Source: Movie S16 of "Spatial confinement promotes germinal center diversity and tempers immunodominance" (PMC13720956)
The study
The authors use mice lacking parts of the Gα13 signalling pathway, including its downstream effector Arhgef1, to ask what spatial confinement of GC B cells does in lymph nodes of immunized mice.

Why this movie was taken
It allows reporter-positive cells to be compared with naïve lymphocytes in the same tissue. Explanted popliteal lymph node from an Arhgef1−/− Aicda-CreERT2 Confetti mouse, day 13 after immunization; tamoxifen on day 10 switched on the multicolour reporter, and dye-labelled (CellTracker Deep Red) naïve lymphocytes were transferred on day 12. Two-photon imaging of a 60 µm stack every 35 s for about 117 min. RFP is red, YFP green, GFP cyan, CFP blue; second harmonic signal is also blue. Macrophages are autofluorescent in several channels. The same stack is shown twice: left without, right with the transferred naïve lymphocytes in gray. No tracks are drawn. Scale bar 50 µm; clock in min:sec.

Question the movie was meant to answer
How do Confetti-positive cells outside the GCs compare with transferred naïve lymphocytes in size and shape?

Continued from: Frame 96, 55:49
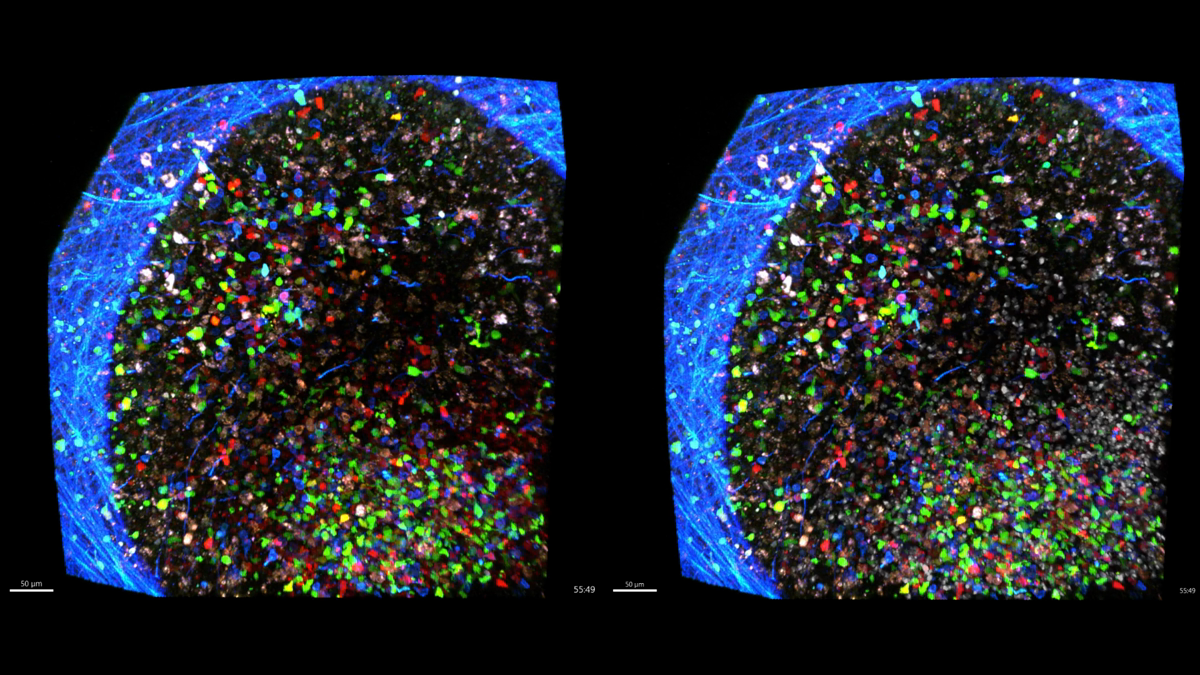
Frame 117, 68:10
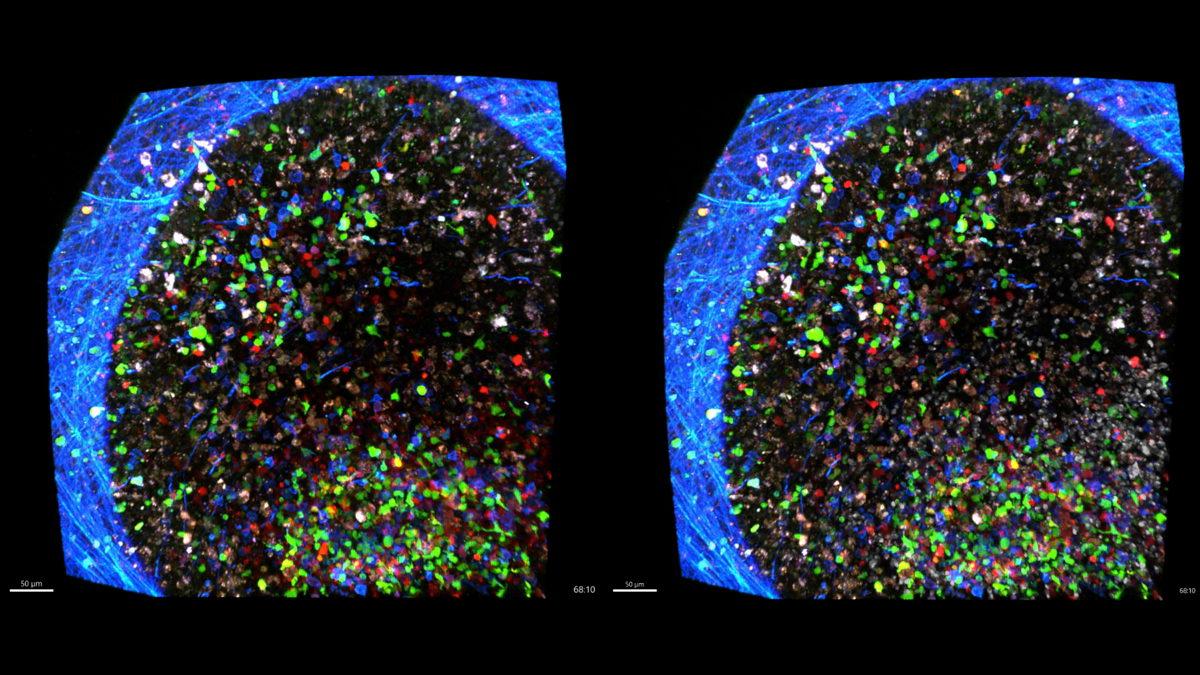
Confetti-positive cells outside the dense cluster still combine sustained travel with stalls. In the sparse tissue, the rounded YFP-positive cell that led the close pair keeps moving away from the cluster in successive same-direction steps. It covers about 55 µm by 65:49 (5–6 µm/min) and nearly 70 µm by 68:10, without its former RFP- and CFP-positive follower. That makes it the most persistent mover so far. It stays compact for most of the way, so sustained travel does not require a long tail.

By contrast, the GFP-positive cell stalls after reaching the YFP-positive cell, stays irregular and lobed until about 59:56, then is no longer distinct. A compact YFP-positive cell remains near that spot throughout; if it is the same cell, this weakens my fragmentation reading and favours membrane shedding or a passing shape change.

Near the naïve cells, a large round YFP-positive cell appears ringed by CFP at 68:10. A separate, irregular CFP-positive cell lies against it from about 65:49, so this is probably two cells touching or overlapping rather than one blast with two reporters. Naïve cells nearby remain much smaller, so large Confetti-positive cells need not be elongated.

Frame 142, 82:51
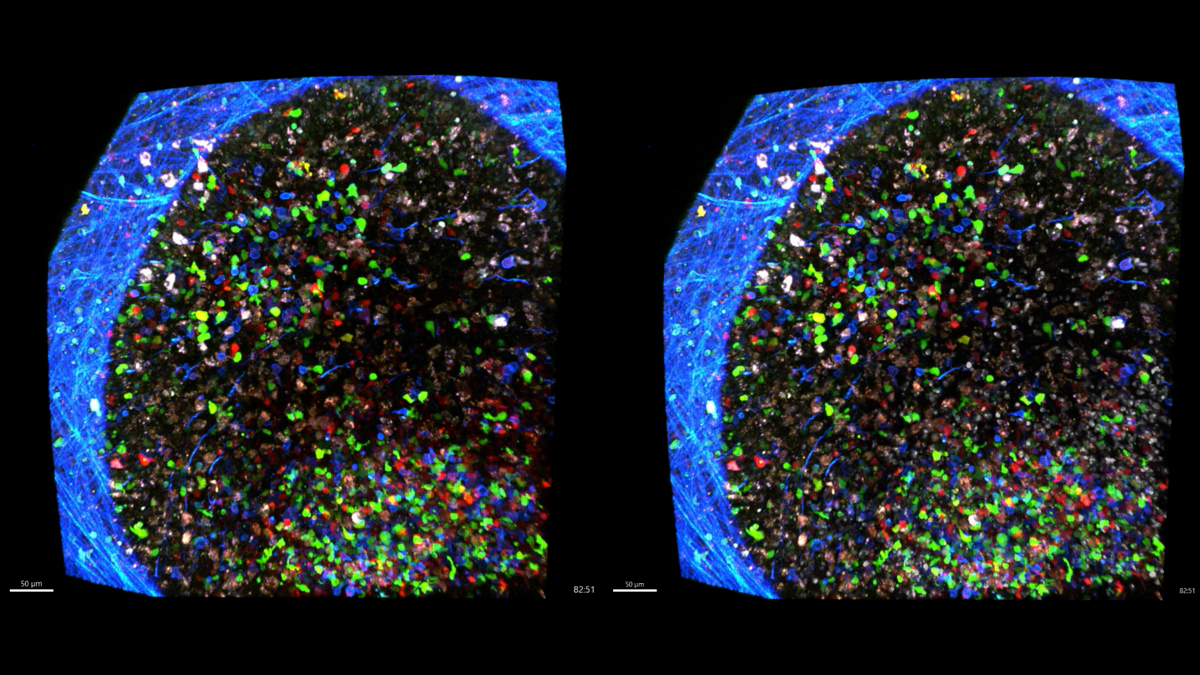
Confetti-positive cells outside the dense cluster keep changing shape as they travel, so large-and-round is a passing state for some of them. The round YFP-positive cell turns angular by 70:31 and moves off, leaving the CFP-positive cell behind. Its CFP rim was therefore a neighbour. It then travels steadily into the sparser tissue, nearly 60 µm over the interval (about 4 µm/min), passing through teardrop, oblong and rounded forms. Among the naïve cells, another YFP-positive cell shifts some 15–20 µm after 78:09, draws out a tail by 81:06 and comes to lie beside a second YFP-positive cell. Other YFP-positive cells I can follow stay at or below about 6 µm/min, so none is clearly faster than earlier movers.

Inside the cluster, a multichannel-bright body stays put while the cells around it rearrange. That suits a tingible-body macrophage, a type shown to be non-migratory in other work (PMC7614509).

Naïve cells still look smaller and compact. They dim gradually, probably through dye fading with some depth drift rather than departure.

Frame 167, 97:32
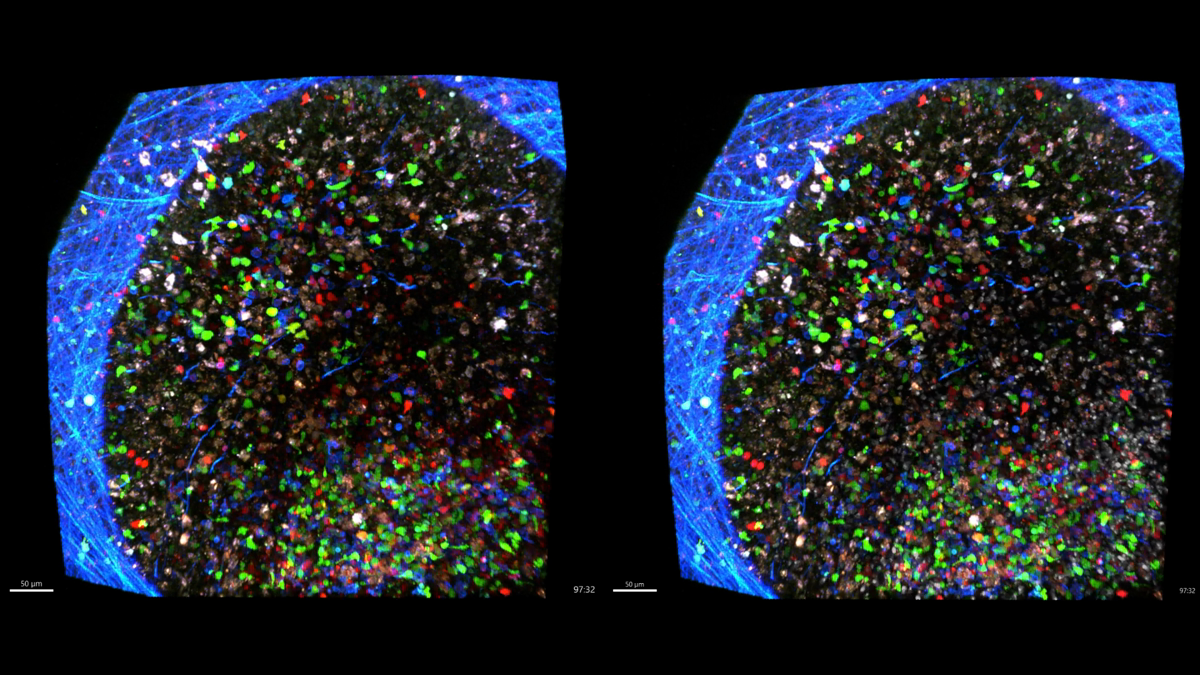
Confetti-positive cells outside the dense cluster crawl, make brief contacts, and in one case probably divide. Near the capsule, a round RFP-positive cell about 13 µm wide lies still beside a smaller RFP-positive neighbour. At about 93:25 it elongates, and by 95:11 it has resolved into two equal, round bodies of about 9–10 µm that stay side by side. Rounding, elongation and halving in about 2 min fit cytokinesis; a second cell sliding out from behind it is possible but less likely. Division would support an activated, cycling state outside the cluster.

At the edge of the naïve-cell zone, two YFP-positive cells meet. One bends into a crescent around a CFP-positive cell by 83:26, the two look like one lobed body at 84:37–85:48, and they separate by 86:23, one rounding and the other becoming multi-pronged. Nearby, an RFP-positive cell is drawn into a teardrop by 97:32, while another stays put from about 95:11. Toward the capsule, a knot of YFP-positive cells forms a ring by 87:33, then loosens.

The bright body inside the cluster remains fixed. Naïve cells remain smaller and compact, without comparable lobes or tails.

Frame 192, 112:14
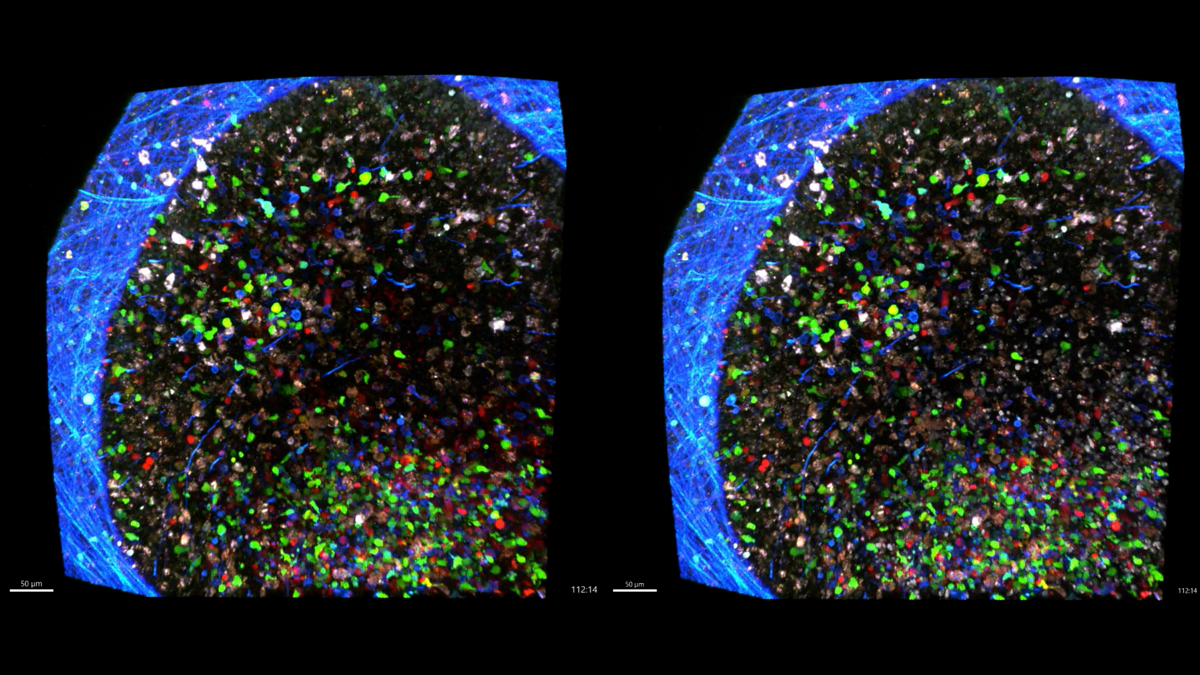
Confetti-positive cells outside the dense cluster can sustain directed crawling, even near the capsule. One bright GFP-channel cell moves deeper into the node in successive same-direction steps, covering roughly 50 µm (3–4 µm/min). It cycles between forms, compact at first, stretched by 104:36, compact again by 107:32, then irregular and lobed by 112:14. This fits repeated front extension and rear retraction, supporting the view that rear contraction persists without Arhgef1. Confetti GFP is normally nuclear, so a signal filling the lobes may be two reporters combined.

Farther from the capsule, a YFP-positive teardrop appears to travel the opposite way, roughly 25 µm after 107:32, so explant drift does not explain these paths. A bright, round YFP-positive cell stays put from about 102:15 while neighbours rearrange, so cells in this region do not share one motile state.

Naïve cells remain small and roundish, whereas the lobed GFP-channel cell reaches about 20 µm long. The bright body inside the cluster is still fixed.

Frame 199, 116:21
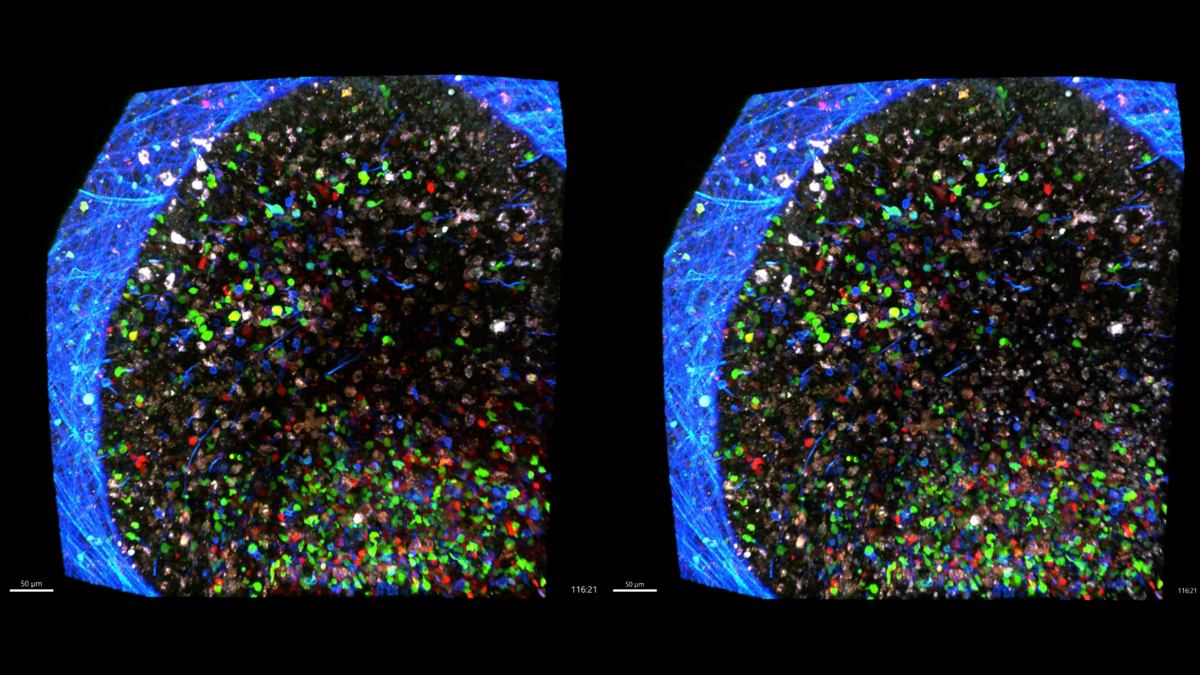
Confetti-positive cells outside the dense cluster are still converting between round and stretched forms as the recording ends. A large, round CFP-outlined cell beside the stationary bright YFP-positive cell shifts about 10 µm by 114:00, stretches into a crescent by 115:10, then breaks into indistinct pieces in the projection, more likely through partial exit in depth or overlap than death. A YFP-positive cell, probably the earlier teardrop, crawls roughly 20 µm farther from the cluster (about 5 µm/min), becoming more compact.

The lobed GFP-channel cell slows to about 10 µm in 4 min and ends with a thin process toward the capsule, consistent with a uropod.

The naïve cells remain small and roundish throughout. The Confetti-positive cells are generally larger and more variable in shape, supporting an activated-blast state. Without an Arhgef1-sufficient comparison or lineage markers, this movie cannot assign that state to Arhgef1 loss or separate escaped GC B cells from plasmablasts.

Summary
S1PR2, acting through Gα13 and Arhgef1, normally activates RhoA and holds GC B cells near the follicle center (known from other work). In this Arhgef1-deficient node, Confetti-positive cells are already dispersed from the dense, probable GC cluster to the capsule at 0:00, so the movie shows the aftermath of dispersal rather than its start. The dispersed cells crawl like amoeboid lymphocytes, alternating travel and pauses; travelling cells mostly make 3–6 µm/min. Travel is clear within the first 2:21. A long-tailed cell is visible at 38:47, cells move in opposing directions by 47:36, and one cell covers nearly 70 µm by 68:10. Round and stretched forms interconvert through 116:21. One RFP-positive cell near the capsule probably divides at about 93–95 min. The cluster persists, with a fixed bright body inside it, probably a tingible-body macrophage. RFP fades everywhere while YFP holds up, mostly photobleaching; RFP also fades in an Arhgef1-sufficient companion recording. Naïve-cell signal falls by about half, probably dye fading; the capsule's inner edge recedes about 20 µm, so slow depth drift adds to this. I saw no convincing death or escape from the cluster.

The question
Confetti-positive cells outside the dense cluster are clearly larger than transferred naïve lymphocytes. Measured at half brightness in the sparse tissue, YFP-positive cells are about 8 µm across and naïve cells about 5 µm, or nearly three times the projected area. Shape differs mainly at the extremes: about a quarter to a third of YFP-positive outlines exceed 12 µm in length, against 2–5% of naïve ones, and lobes, teardrops and tails are seen among Confetti cells. The typical length-to-width ratio is similar, about 1.5 in both, and naïve cells are only a few pixels wide, so their finer shape is barely resolved. The best evidence is 0:00, 15:17 and 38:47, when naïve cells are well seen, and 47:36 for neighbours in one place; 82:51 and 116:21 are weaker because naïve cells are faint. Overlap in projection and reporters filling different compartments limit precision. The contrast fits activated blasts but cannot separate GC B cells from plasmablasts, or show that Arhgef1 loss causes it.

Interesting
1. A dense cluster persists for 116 min without Arhgef1. Other cues, such as CXCL13, or other Gα13-linked RhoGEFs may retain some cells, or loss may be balanced by proliferation. Persistence is clear; the cause is a guess. Photoconverting the cluster and counting leavers, with CXCL13 blocked or a second RhoGEF deleted, would test this.

2. Stretched or tailed cells recover compact shapes (12:20–14:42; 43:29–47:36; 97:32–112:14), so rear retraction probably survives without Arhgef1. I am moderately confident: depth exit can mimic shortening, but the first cell, about 30 µm long, stays bright as it shortens. Single-cell 3D tracking with a RhoA activity sensor or labelled myosin, against Arhgef1-sufficient cells, would test it.

3. Stationary and travelling cells share the same tissue, movers take opposing paths (47:36, 112:14), and one stationary round cell probably divides (93–95 min). Dispersed cells may comprise several states, such as GC B cells and plasmablasts, or simply pause intermittently, sometimes to divide. The mixed behaviour is clear, its cause uncertain. Blimp-1 and cell-cycle reporters with long 3D tracks would separate these, and S1P or chemokine blockade could reveal guidance.

